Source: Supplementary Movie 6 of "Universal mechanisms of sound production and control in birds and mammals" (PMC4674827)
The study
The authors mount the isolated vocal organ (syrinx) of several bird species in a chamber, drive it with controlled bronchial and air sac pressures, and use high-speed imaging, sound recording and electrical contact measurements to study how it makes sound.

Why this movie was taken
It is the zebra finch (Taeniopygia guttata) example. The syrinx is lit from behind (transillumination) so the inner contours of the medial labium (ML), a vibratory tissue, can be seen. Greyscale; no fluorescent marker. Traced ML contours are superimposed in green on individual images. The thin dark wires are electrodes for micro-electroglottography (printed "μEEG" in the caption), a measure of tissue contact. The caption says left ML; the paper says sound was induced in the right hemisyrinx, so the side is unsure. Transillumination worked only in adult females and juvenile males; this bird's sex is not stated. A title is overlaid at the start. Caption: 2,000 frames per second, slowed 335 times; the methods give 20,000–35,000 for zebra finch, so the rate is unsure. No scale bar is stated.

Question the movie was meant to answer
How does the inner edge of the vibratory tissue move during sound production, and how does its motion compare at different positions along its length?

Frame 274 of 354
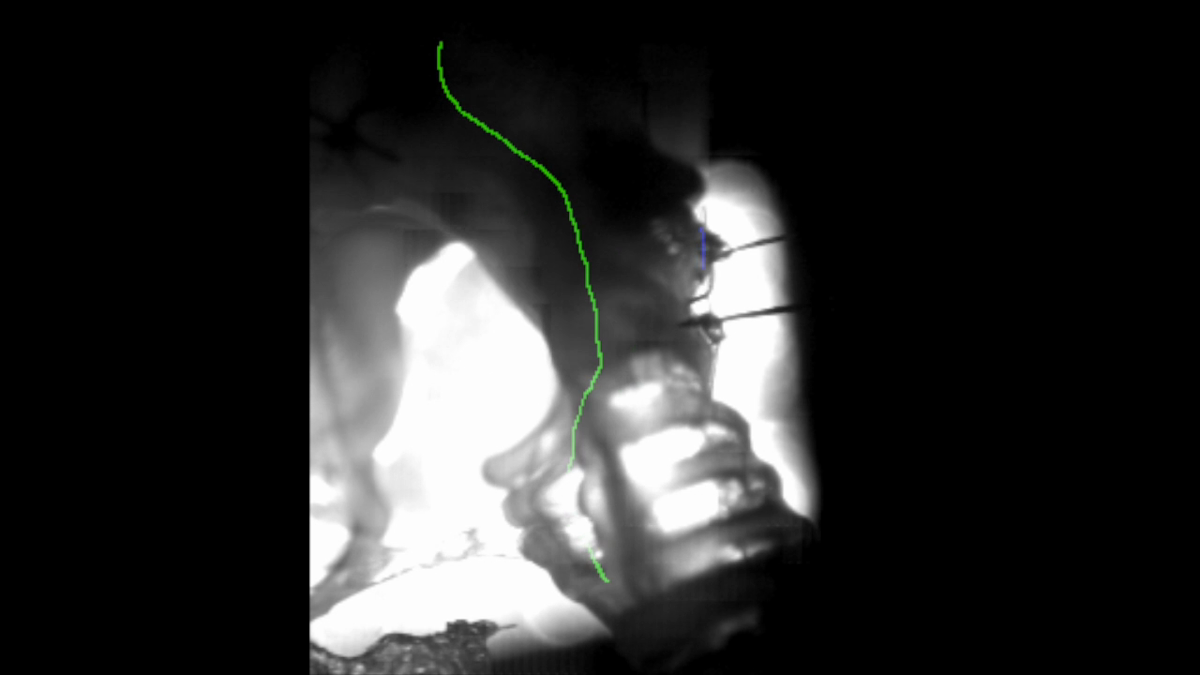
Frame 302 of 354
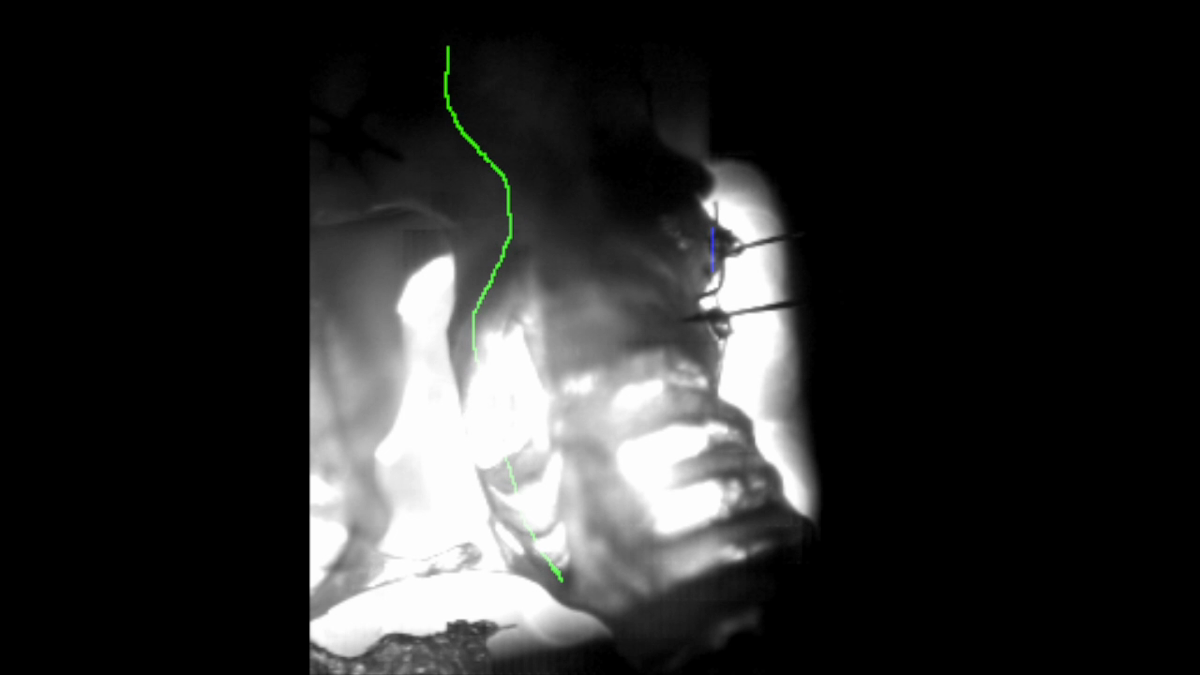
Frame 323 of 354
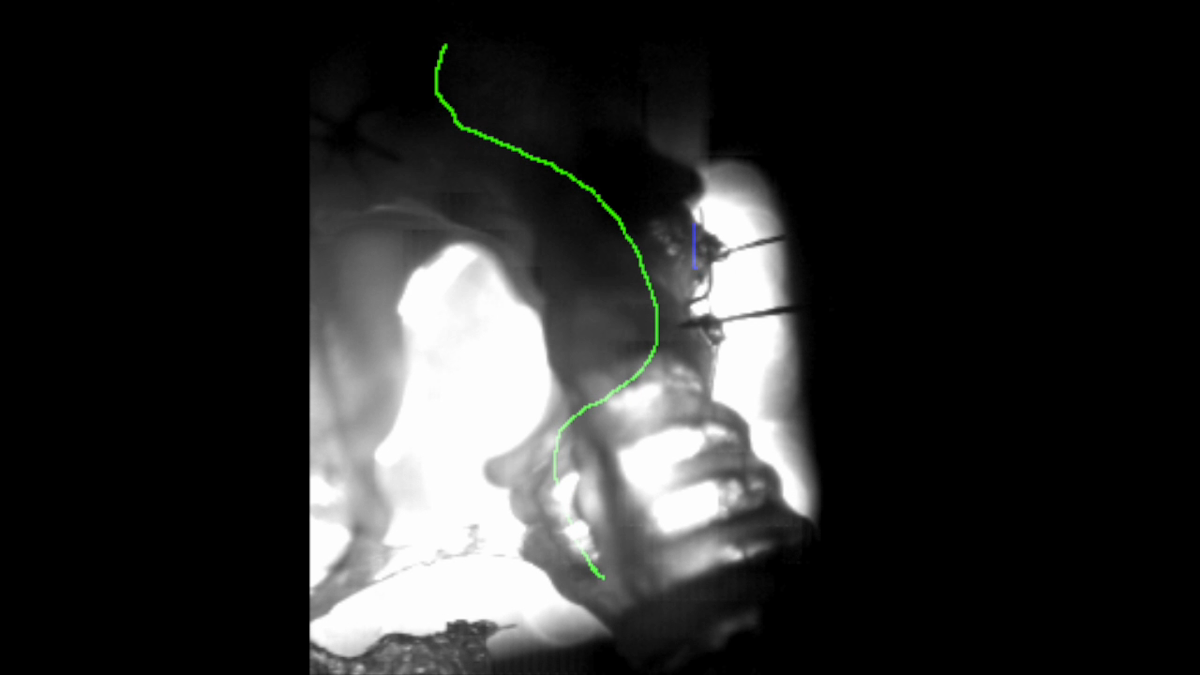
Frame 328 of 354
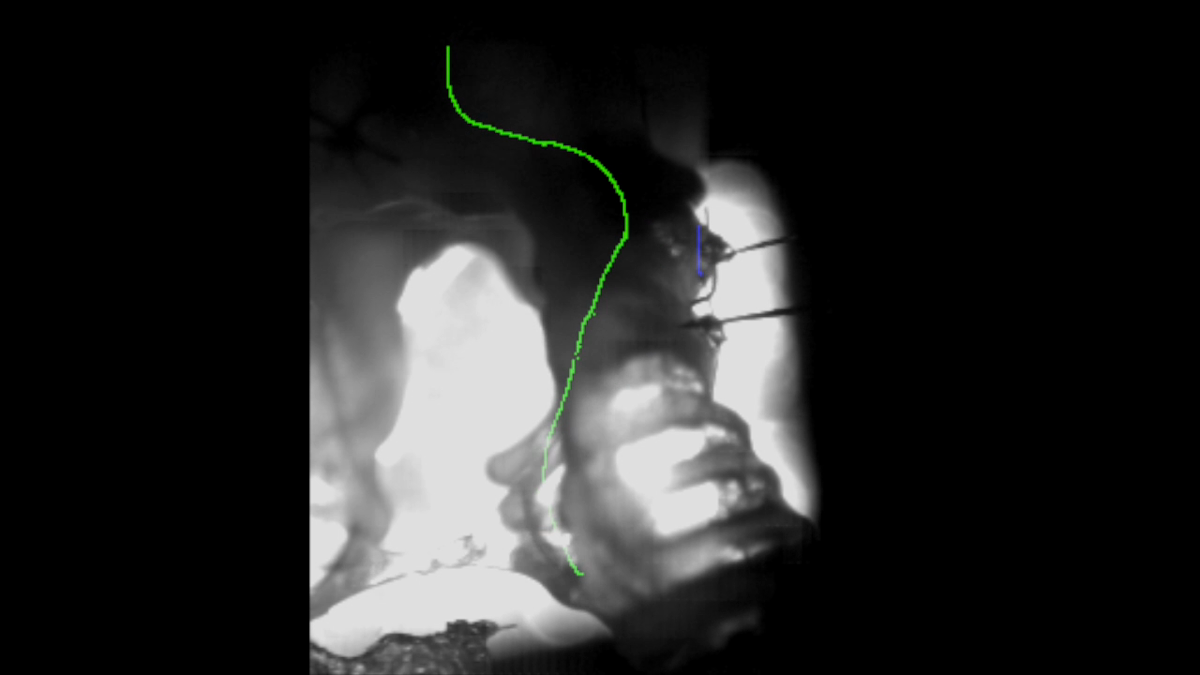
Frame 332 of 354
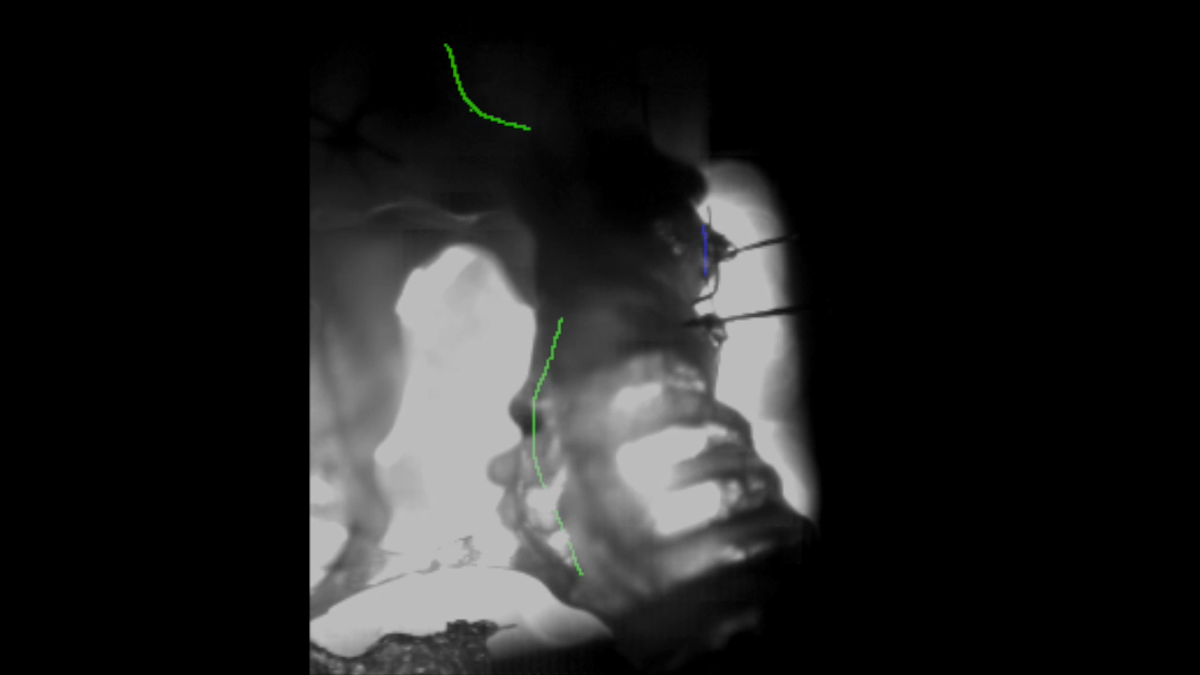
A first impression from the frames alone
A lateral bulge travels from bronchus to trachea, so parts of one edge move in opposite directions. Seen: the most lateral point moves from near the lower electrode to the upper one (274 to 279; 323 to 328), while the bronchial part already retreats medially. The untraced wall shows the same order in three openings (133-143, 185-192, 232-239). Established: in mammalian vocal folds a similar upstream-first lag helps flow feed energy into tissue. Inference: the same aeroelastic mechanism works here. This answers the movie's question directly, so it is important but not unexpected.

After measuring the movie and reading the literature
Finch voice tissue ripples from bronchus to trachea
In one isolated zebra finch voice organ, the bulge in the vibrating tissue starts at the lung end and runs toward the windpipe in every closing movement measured, so neighbouring parts briefly move in opposite directions, which the source paper already reports and plots as its main result.

What could not be tested comes first: this movie holds no pressure, flow or energy measurement, so the proposed cause is untested here. There is no silent control, and the cranial part of the opening stroke is not traced.

The traced edge is the inner border of one vibrating labium. As it swings laterally the airway narrows (inference from the anatomy in Fig. 3a). The question was whether all levels swing together.

Around closure they do not. In 2 of 2 traced closures the most lateral point climbs from the bronchial toward the tracheal end: y=365 to 210 over frames 274-280, and y=380 to 223 over 320-328. Meanwhile the caudal part already retreats: from 323 to 325, levels y=150-270 moved laterally by 9-57 px while y=300-390 moved medially by 8-28 px. The opposition lasts a few frames in about 48.

Hand-drawn lines could create this, so I measured untraced footage. In 2 of 2 complete, non-overlapping cycles tissue darkness in cranial rows lags caudal rows by 5.5 and 5.3 frames over 225 px, about 11% of a cycle. The sign flips when time is reversed.

Some measurements do not show the wave. At the widest-open turning point I found no ordered delay, and an automatic edge detector gave unordered lateral extremes, though it jumped between structures. One of three strips was weak. Traced peaks at mid-length differ by at most a frame. The claim is therefore confined to the closing phase of one recording.

Two of three other movies measured agree: both pigeon walls and tinamou pixels. Dove was ambiguous; ostrich was opened but not measured.

The best explanation is a caudo-cranial tissue wave riding on the side-to-side swing, which in vocal fold theory lets airflow feed net energy into tissue. The motion is seen; the energy transfer is inferred. Support from an inertive air column, or two entrained modes, is not excluded by kinematics.

None of this is new. The wave is the source paper's first hypothesis and headline result. Fig. 3 shows this view with traced stills, contact-signal delay and a slanted opening map; Fig. 4c plots zebra finch wave speed; the Methods already use caudal and cranial kymographs.

Side notes: the figure labels the contour 'Right LL', the caption left ML. The 48.3-frame period suits 20,000 frames/s if this is the 420 Hz recording of Fig. 3 (inference).

Verdict: real, already published, low interest.

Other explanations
(1) Tracing artefact: about 2%. Against: the lag is in untraced pixels in 2 of 2 complete cycles. Some cranial contour detail in dark tissue may still be drawn by inference.
(2) Projection, out-of-plane motion or overlap of several moving structures: about 10% as a material contributor. For: one camera view, weak strip 520-560, unordered turning points. Against: the paper's two-electrode contact signals show the same order (Fig. 3d).
(3) Wave real but not the main energy source, with tract inertance sustaining oscillation: about 15%. Titze treats both mechanisms as possible and usually coexisting. Kinematics cannot decide.
(4) Two entrained vibration modes rather than a freely propagating wave: not separable here. For: the lag is uneven, with almost none across y=270-390 at peak. It is compatible with MEAD.

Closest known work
PMC4674827 (source, opened): nearest. Same movie, wave, direction and proposed mechanism; it adds contact signals and speed against F0. Left as new: nothing of substance; only the frame-by-frame numbers for opposite motion, already implied by its phase delay and Fig. 1a.
PMC9533394 (opened, passages): vocal fold model; an upward mucosal wave with out-of-phase edges gives net energy transfer, inertance as the other mechanism. Not birds.
PMC7979720 (opened, passages): zebra finch syrinx in vitro, adopts MEAD; the passages read do not describe this wave.
PMC6366696 (opened, passages): acoustic theory of the syrinx, inertance; not wave kinematics in passages read.
PMC2894075 (opened, passages): zebra finch labial anatomy; no wave in passages read.

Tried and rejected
First raw kymograph used a black reference region, redone in a check. First contour extraction clipped x<480, redone; peaks are unaffected. Automatic dark-edge retrace jumped between structures; its unordered result is reported as unfavourable, not discarded. Zebra finch slopes and permutation test in a check were spoiled by phase wrapping; replaced by checks. The intended static controls in a check failed (one strip moved, one was black). The four windows in a check overlapped; replaced by two non-overlapping cycles in a check. 'Fall by 30 px' times at y=180-240 (call 37B) fall after trace gaps of 10-16 frames and are not used. Absolute speed rejected, no scale bar. Dove columns disagree and are called ambiguous.

